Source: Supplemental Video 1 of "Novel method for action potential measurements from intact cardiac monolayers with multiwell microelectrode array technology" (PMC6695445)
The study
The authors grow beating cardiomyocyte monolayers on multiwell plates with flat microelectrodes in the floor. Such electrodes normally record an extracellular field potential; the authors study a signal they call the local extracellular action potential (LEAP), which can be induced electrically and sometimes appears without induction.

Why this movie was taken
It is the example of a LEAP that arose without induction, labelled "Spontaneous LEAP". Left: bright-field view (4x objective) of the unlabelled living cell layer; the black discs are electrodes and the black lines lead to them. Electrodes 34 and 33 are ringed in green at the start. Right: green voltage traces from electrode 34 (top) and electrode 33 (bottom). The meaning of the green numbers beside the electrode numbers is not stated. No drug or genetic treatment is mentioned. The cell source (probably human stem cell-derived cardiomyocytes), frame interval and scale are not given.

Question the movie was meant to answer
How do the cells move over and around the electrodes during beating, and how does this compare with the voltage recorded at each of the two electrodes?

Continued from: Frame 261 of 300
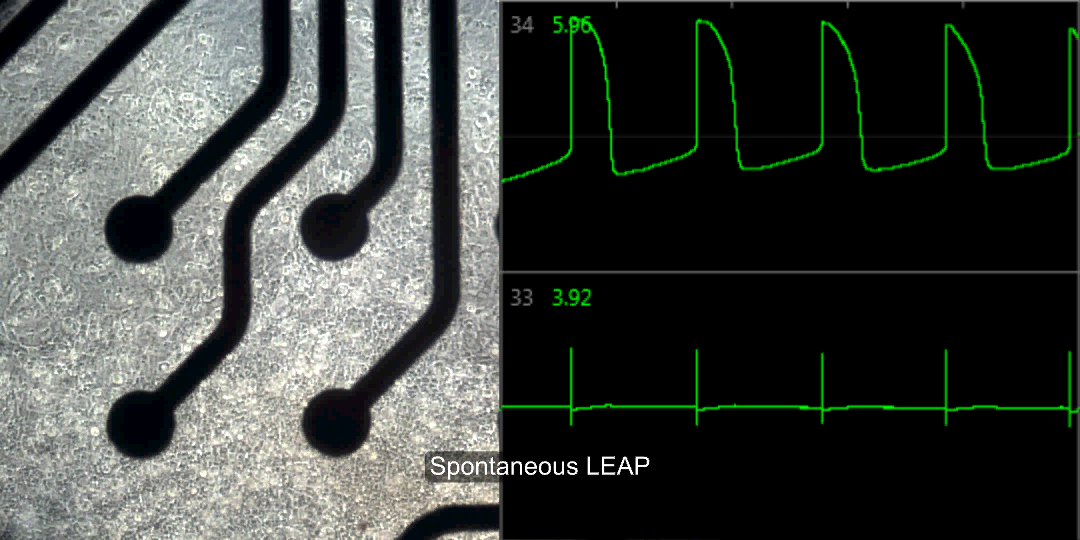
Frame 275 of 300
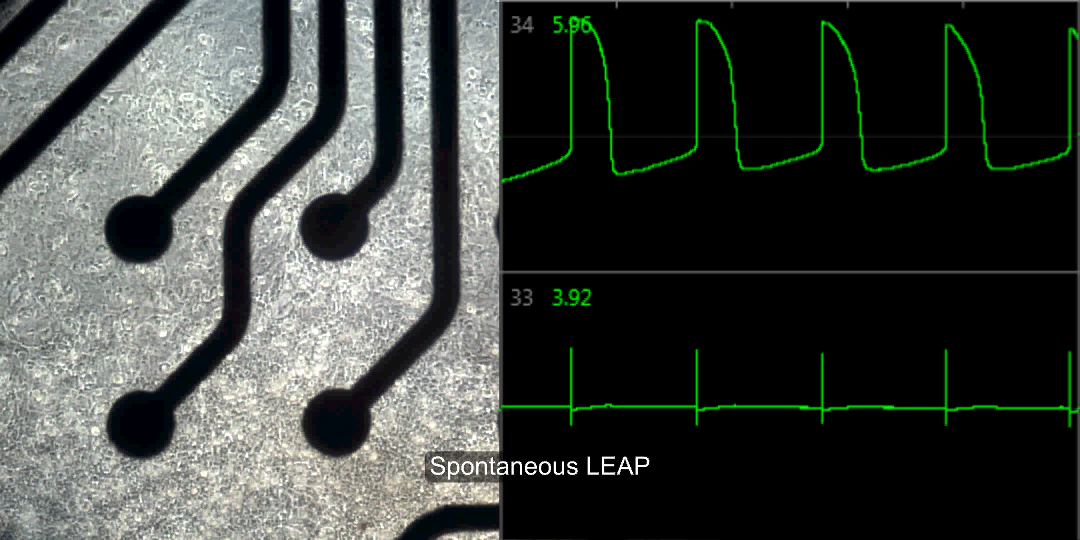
The sheet relaxes from its fourth beat. Cells around 34 move back toward the electrode from every visible side: recovery is about two-thirds complete by frame 268 and nearly finished by 275. As they return, the cells beside 34 sharpen again into fine drawn-out streaks, and the small round body shifts back toward the rim. The streaks therefore mark the resting state here, and fade when the patch is stretched or moves out of focus. Cells around 33 have already returned and hardly move.

The return is slower than the outward step that opened the beat. In cardiomyocytes generally, calcium is pumped back into stores, troponin again blocks myosin, and elastic recoil restores length. Since the cells around 34 return without lasting displacement, the sheet must stay mechanically joined across or around the electrode. Four beats with the same pattern show regular contraction at about one per 70 frames. The traces still do not advance, so no particular LEAP can be matched to this relaxation.

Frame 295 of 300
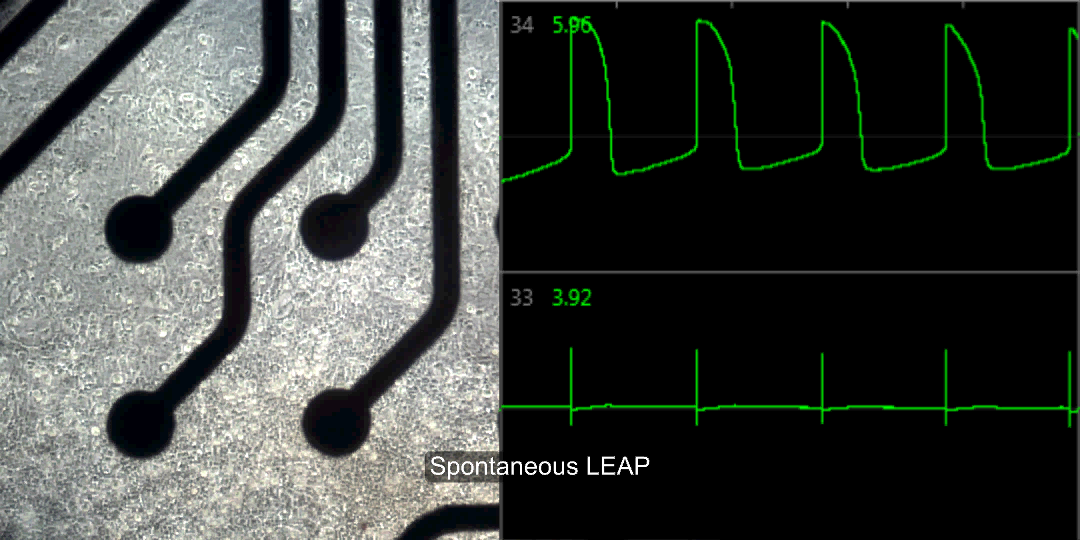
The sheet is at rest through this interval. Cells around 34 finish settling within the first few frames, and from then on outlines and small bodies near all four electrodes keep their positions. Slight sharpening of texture near the two unmarked electrodes comes without displacement, so it is more likely image refresh than movement. This is the diastolic pause after the fourth beat: calcium is normally low, cross-bridges are detached, and the membrane should be drifting back toward threshold.

On the rhythm of the earlier beats, no contraction is due yet, so the stillness fits regular firing and does not suggest that the layer has stopped. The resting cells around 34 again lie where they did before the beat, which shows that the outward pull is reversible. The recorded beats do not advance. The movie therefore supports a regularly beating sheet in which tissue around the LEAP electrode moves far more than tissue around the field-potential electrode, but it does not show that this movement explains why 34 records a LEAP.

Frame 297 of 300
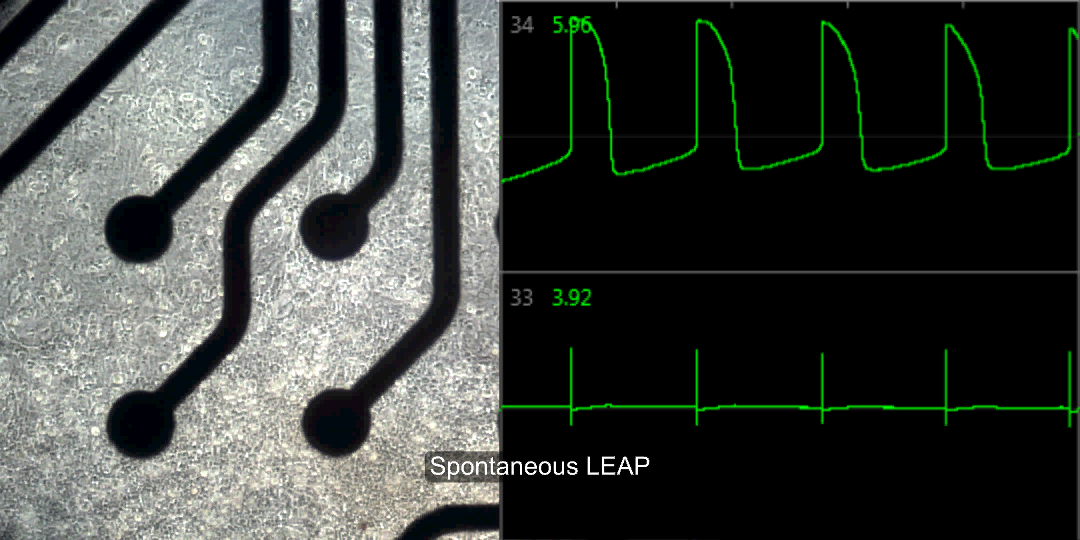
The sheet shows no contraction or relaxation across these two frames. The small round body and the oval cell outline beside 34 keep their distance from its rim. Texture there is slightly crisper, but so is texture among cells farther away, and without displacement this is probably image refresh. On the roughly 70-frame rhythm the next beat is not yet due, so the layer is still in diastole.

The matched upstrokes limit how the movement is read. In stem cell-derived cardiomyocyte sheets, excitation spreads at about 9 to 23 centimetres per second (PMC7844414, PMC7511828), so it would probably cross between neighbouring electrodes within milliseconds. The visible lead of cells near 33 over those near 34, up to a few frames, is then probably longer than the conduction time at ordinary playback, and more likely reflects local calcium release, stiffness or passive pulling. With the traces fixed and the metal opaque, the movie cannot tie these differences to the LEAP.

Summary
The cardiomyocytes form one coupled, spontaneously beating sheet. Excitation normally spreads through gap junctions, and calcium entering during each action potential triggers contraction. The displayed record shows four complete beats and the start of a fifth. At 34 each is a LEAP with a steep upstroke, plateau, fast repolarization and slow climb; at 33 each upstroke coincides with a sharp field-potential spike. Shared excitation read through different cell–electrode contacts is the simplest explanation. The traces never advance, so they report recorded beats rather than the state of the cells in each frame.

The view of the cells is live and shows four contractions, with movement beginning at about frames 28, 97–100, 170 and 241, about 70 frames apart. Each peaks within about 10 to 15 frames and is largely over about 30 frames after it begins, followed by a long rest; the movie ends in the rest after the fourth beat. The frame interval is unknown, so times are given as frames.

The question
Each contraction moves the cells around 34 outward, away from the electrode on every visible side, by up to about a twentieth of an electrode diameter, and relaxation brings them back to the same place. Cells around 33 move several times less, first toward 34 and then away; cells near the two unmarked electrodes move less still, and the electrodes stay put. Movement starts slightly earlier near 33, where the sampling catches it, and ends earlier there; 34 recovers last. So the LEAP electrode sits at the centre of the strongest movement and the field-potential electrode does not. The cells stay more than half displaced for about 28% of a cycle, close to the fraction for which the LEAP stays above half-height, which supports reading the outward phase as contraction. Individual beats cannot be paired with the fixed traces, and the metal hides the cells directly over it. The association between large movement and LEAP is clear in this one pair, but cause is not shown.

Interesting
First, the outward movement on all sides of 34 suggests that cells over and beside it are stretched at each beat by stronger shortening farther out, or that the sheet there is weakly anchored and rises. Repeated strain could open or tighten the contact and so favour a LEAP, or a weakened patch could cause both. Confidence in the movement is high and in the cause low. In the paper's second movie, the electrode with an induced LEAP has much smaller movement around it and no sustained outward pull, so such a pull is probably not needed once a LEAP is induced, although that view is dimmer. Confocal side views, traction imaging, adhesion staining and blebbistatin, to see whether the LEAP persists without contraction, would test this.

Second, the LEAP peaks at 34 fall by several percent across the displayed beats, while the spikes at 33 show no steady decline. Slow resealing or loosening at 34 is plausible, since recorded action potentials also shrink as membranes reseal after electroporation (PMC8433144); baseline drift could contribute. Confidence is low; longer raw recordings with impedance at 34 would help.

Third, the slow climb at 34 steepens before each upstroke. That fits pacemaker-like inward current, or charge arriving from neighbours that fired earlier. I am moderately confident that it is not simple filter recovery. Simultaneous patch-clamp or voltage-dye recording, activation mapping across electrodes, and ivabradine to block the funny current would test it.

